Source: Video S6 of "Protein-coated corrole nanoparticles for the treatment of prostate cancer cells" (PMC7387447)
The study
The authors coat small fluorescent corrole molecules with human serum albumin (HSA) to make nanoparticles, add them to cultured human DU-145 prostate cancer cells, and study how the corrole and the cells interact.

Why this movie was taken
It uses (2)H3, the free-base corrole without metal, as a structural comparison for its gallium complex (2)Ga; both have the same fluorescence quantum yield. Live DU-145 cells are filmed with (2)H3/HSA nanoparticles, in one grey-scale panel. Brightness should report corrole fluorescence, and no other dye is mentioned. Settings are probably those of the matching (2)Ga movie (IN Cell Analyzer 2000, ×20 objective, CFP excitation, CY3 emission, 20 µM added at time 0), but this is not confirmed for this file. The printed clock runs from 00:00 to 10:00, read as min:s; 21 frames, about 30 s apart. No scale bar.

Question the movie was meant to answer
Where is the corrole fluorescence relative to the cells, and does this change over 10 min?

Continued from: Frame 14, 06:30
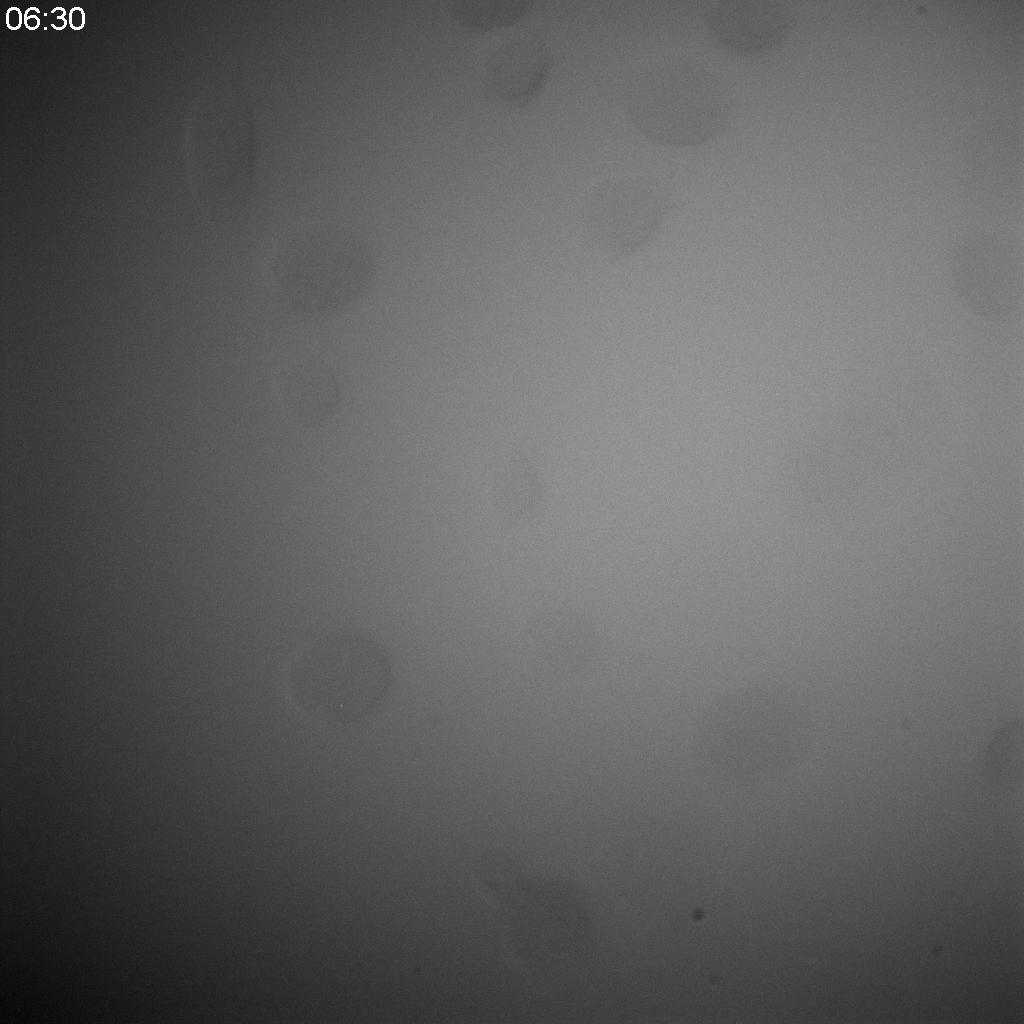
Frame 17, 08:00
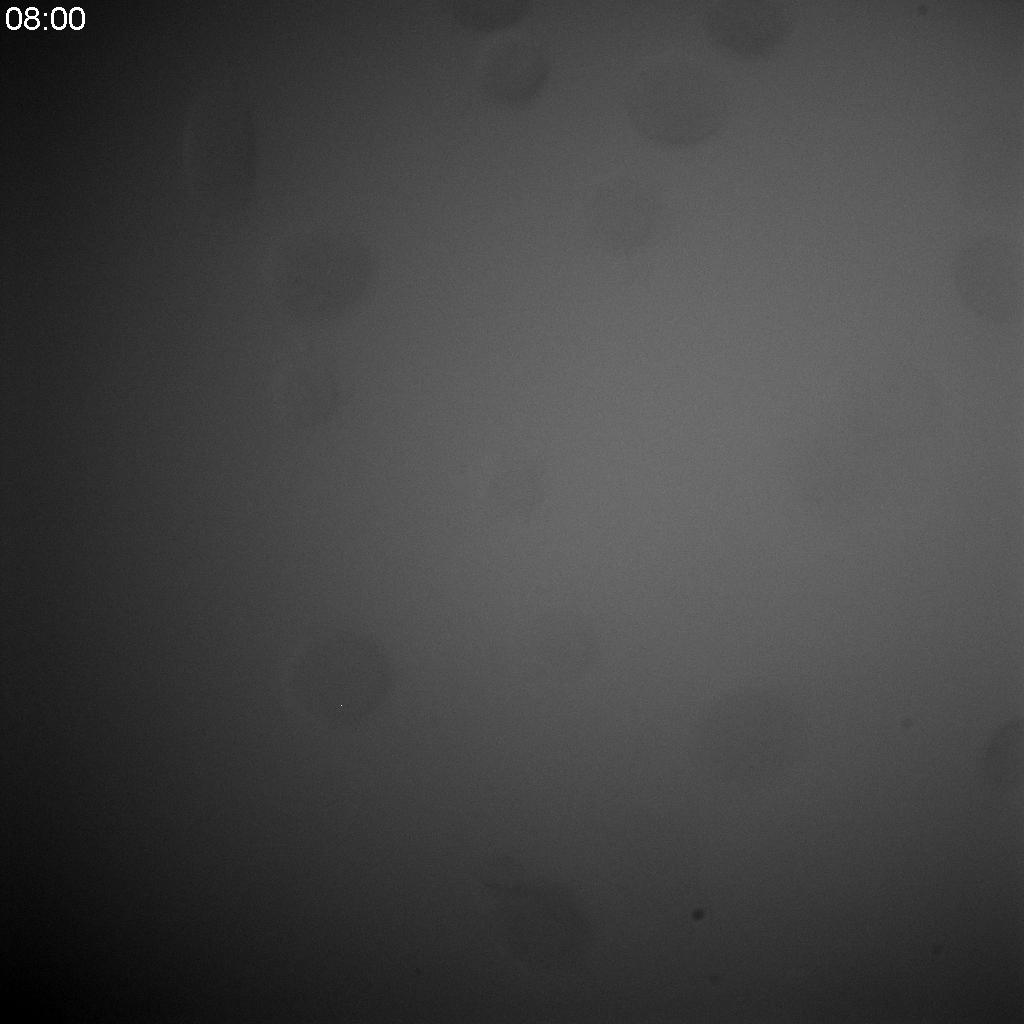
The DU-145 cells still do not take up visible (2)H3 by 8 minutes, even as corrole signal in the medium falls by just over a quarter near the centre. Each discernible cell dims with the fluid beside it and stays slightly darker, without endosome-like spots or a continuous bright rim. The small central cells nearly merge with the medium, but they lose brightness rather than gain it, so this is not evidence of corrole entry.

The fall proceeds in similar steps over 90 s across the whole field, unlike the earlier abrupt reversals. Gradual photobleaching or quenching could produce it, as could drifting illumination. The steadiness before 6.5 minutes therefore argues less strongly against bleaching than I suggested, although bleaching alone cannot explain the earlier rebounds.

The cells hold their positions and rounded shapes, and the lobe beside the lowest cell does not clearly grow, so nothing here indicates swelling, detachment or progressive blebbing.

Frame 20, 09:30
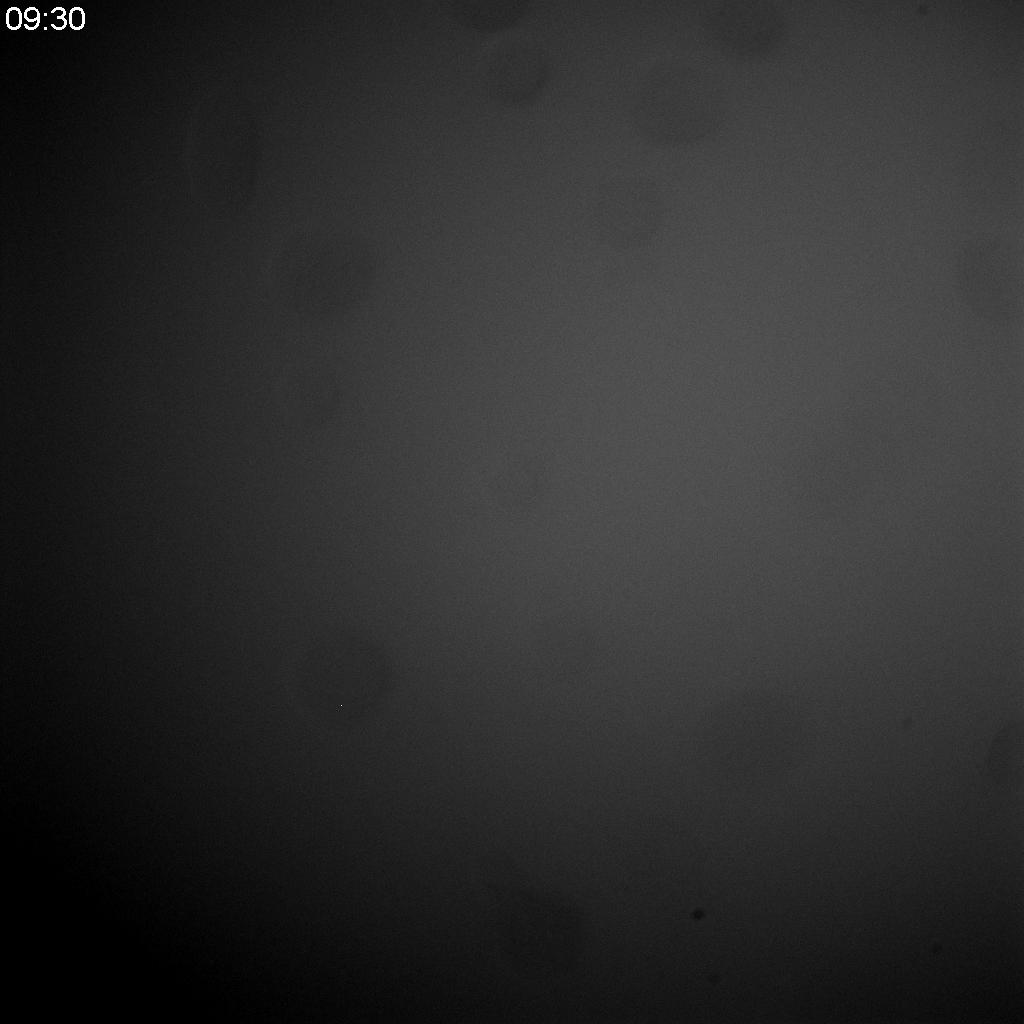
The DU-145 cells still show no visible (2)H3 uptake at 9.5 minutes, near the end of the movie. Corrole signal in the medium falls by roughly another quarter near the centre, and the cells dim with it. Those still discernible remain slightly darker than the adjacent fluid, without endosome-like spots or a continuous bright rim. Transfer into these cells therefore does not explain the loss, although weak uptake would be harder to detect in this dimmer field.

The decline has now run in one direction for about three minutes. Since 08:00 the field has lost a broadly similar amount of signal nearly everywhere, so the dim side loses proportionally more and its far corner reaches display black. Bleaching or a weaker lamp alone should instead take most from the brightest region. A falling diffuse background or a drifting black level fits better, with some bleaching still possible; this says little about the corrole itself. The lowest cell looks relatively darker only because its surroundings are near black.

The cells keep their rounded outlines and move only slightly, with no visible swelling or detachment. The lobe beside the lowest cell fades with the local signal and shows no growth.

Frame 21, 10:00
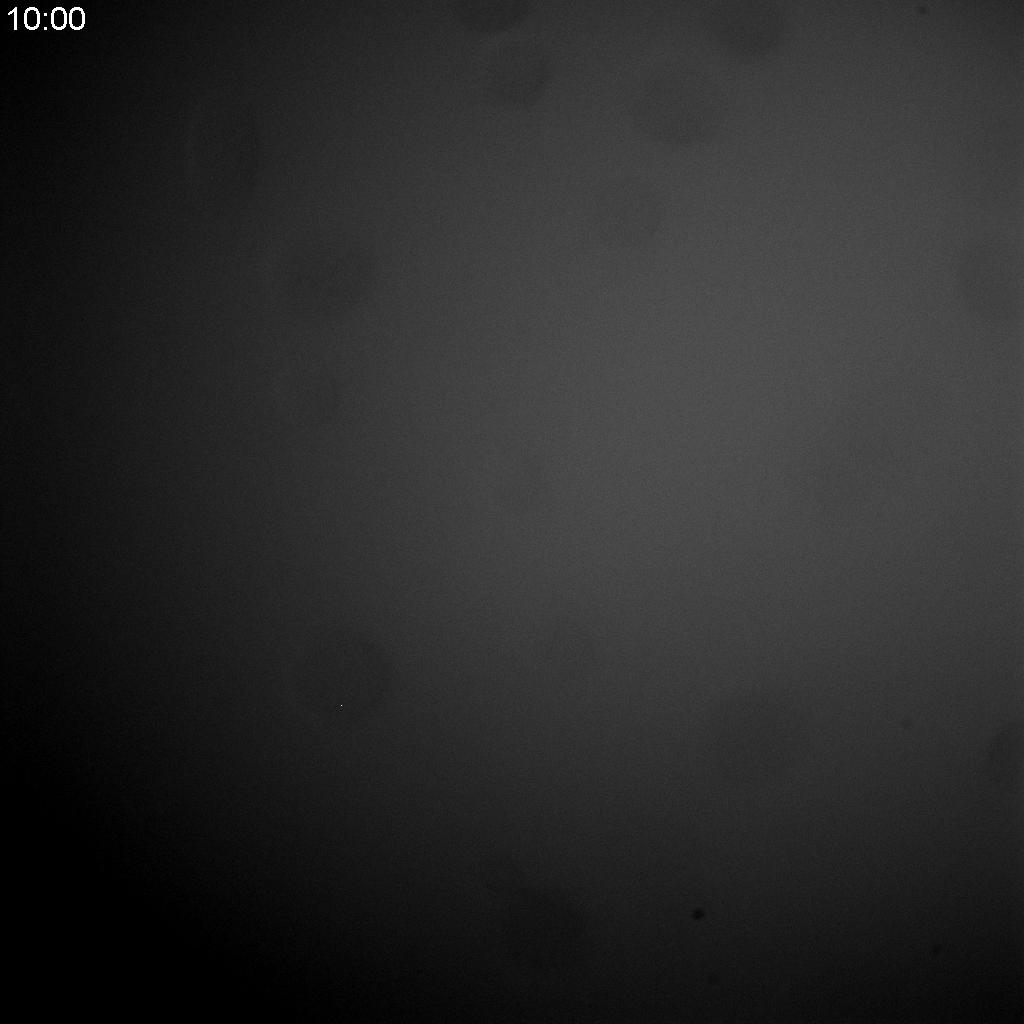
The DU-145 cells finish the 10 minutes without visibly concentrating (2)H3. Over the last 30 s the medium dims only slightly, mostly on the already dim side, and the cells dim with it. Those still discernible remain slightly darker than the adjacent fluid, with no endosome-like spots or continuous bright rim. The elongated cell's light edge has almost faded, again unlike stable membrane binding.

The paper's (2)Ga movie shows what accumulation looks like: those cells carry bright rims at time 0, and most brighten past their medium within the first few minutes. The (2)H3 cells never do this. Free-base corrole may therefore bind or enter less, or fluoresce less once inside; each is a guess from one field per compound.

Low-level entry remains open. The cells lost most of their contrast by 01:30 and never regained it, so corrole inside near the outside level, or more out-of-focus light, would both fit. Quenched corrole inside would be invisible, and endocytosis may need longer than 10 minutes to show. The cells stay rounded, with no visible swelling or collapse, but this cannot establish viability.

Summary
Human serum albumin keeps the hydrophobic corrole (2)H3 dispersed around rounded DU-145 cells. Fluorescence could reach the cells by endocytosis of particles, or by corrole leaving albumin for the plasma membrane; accumulation by either route is not visible here. At 00:00 the cells are dark silhouettes, about 11-31% darker than bright medium. By 00:30 the medium signal more than halves, while nearly all the cells shift together, indicating flow or stage drift. Fluorescence drops further at 01:00, then rebounds by 01:30 and rises to 03:00. Across the first 90 s the cells lose most of their contrast, mostly in the 01:00-01:30 step, and it never returns. From then on most are only about 2-7% darker than their medium. The signal fluctuates before falling steadily from about 06:30 to the end. The reversals rule out bleaching alone, and the late loss is broadly similar in amount across the field, as a falling background or black level would give. The paper's (2)Ga movie shows a similar drop, rebound and late decline, so these swings are not peculiar to (2)H3 and probably come largely from the imaging or the addition. The cells keep their shapes without visible swelling or collapse.

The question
The movie answers partly. Corrole fluorescence is clearly lower in the cells than outside at 00:00 (the clearest frame), and the discernible cells are still slightly darker than adjacent medium at 01:30, 04:30, 08:00 and 10:00. No frame shows a convincing complete bright rim, endosome-like spots or accumulation above the medium. The location therefore does not visibly reverse within 10 minutes, but the early loss of contrast means that entry up to nearly the outside level cannot be excluded; out-of-focus medium light could produce the same picture, and quenched corrole would be missed. In the paper's (2)Ga movie, cells have bright rims at 00:00, and all four cells measured exceed their medium by 03:00 and go on gaining contrast. Accumulation above the medium would thus have been visible here. The gallium complex evidently gives much stronger cell-associated fluorescence, although one field each cannot separate uptake from brightness inside cells.

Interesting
1. The (2)H3 cells lose contrast in the same first 90 s in which the (2)Ga cells fill with signal. Rapid, limited entry of (2)H3 is possible; more glowing medium above and below the cells is equally plausible. Brighter illumination alone is not enough, because the cell-to-medium difference does not grow with the medium, and outlines do not blur. Confidence in uptake is low. Confocal sections with a membrane-impermeant fluorescent dextran, plus extraction of corrole from washed cells, would test it.

2. In the paper's 90-min (2)H3 movie, some cells become faintly lighter than their medium by 30 min while others stay darker, and none becomes as bright as the (2)Ga cells. Slow or weak uptake is plausible, but light edges and focus confuse such small differences; confidence is low. Washing off the medium before imaging, then measuring each cell, would test it.

3. The cells are already rounded at 00:00 and do not visibly spread, although attached DU-145 cells are usually flat. Many cells are also round at the start of the paper's (2)H3 calcium movie, so the preparation probably favours this shape. They may be loosely attached or stressed, which could alter uptake; I am confident about the shape but not the cause. A small lobe beside the lowest cell is also present at 00:00 and could be a bleb or a neighbour. Phase-contrast imaging before addition, a viability dye and annexin V would help.

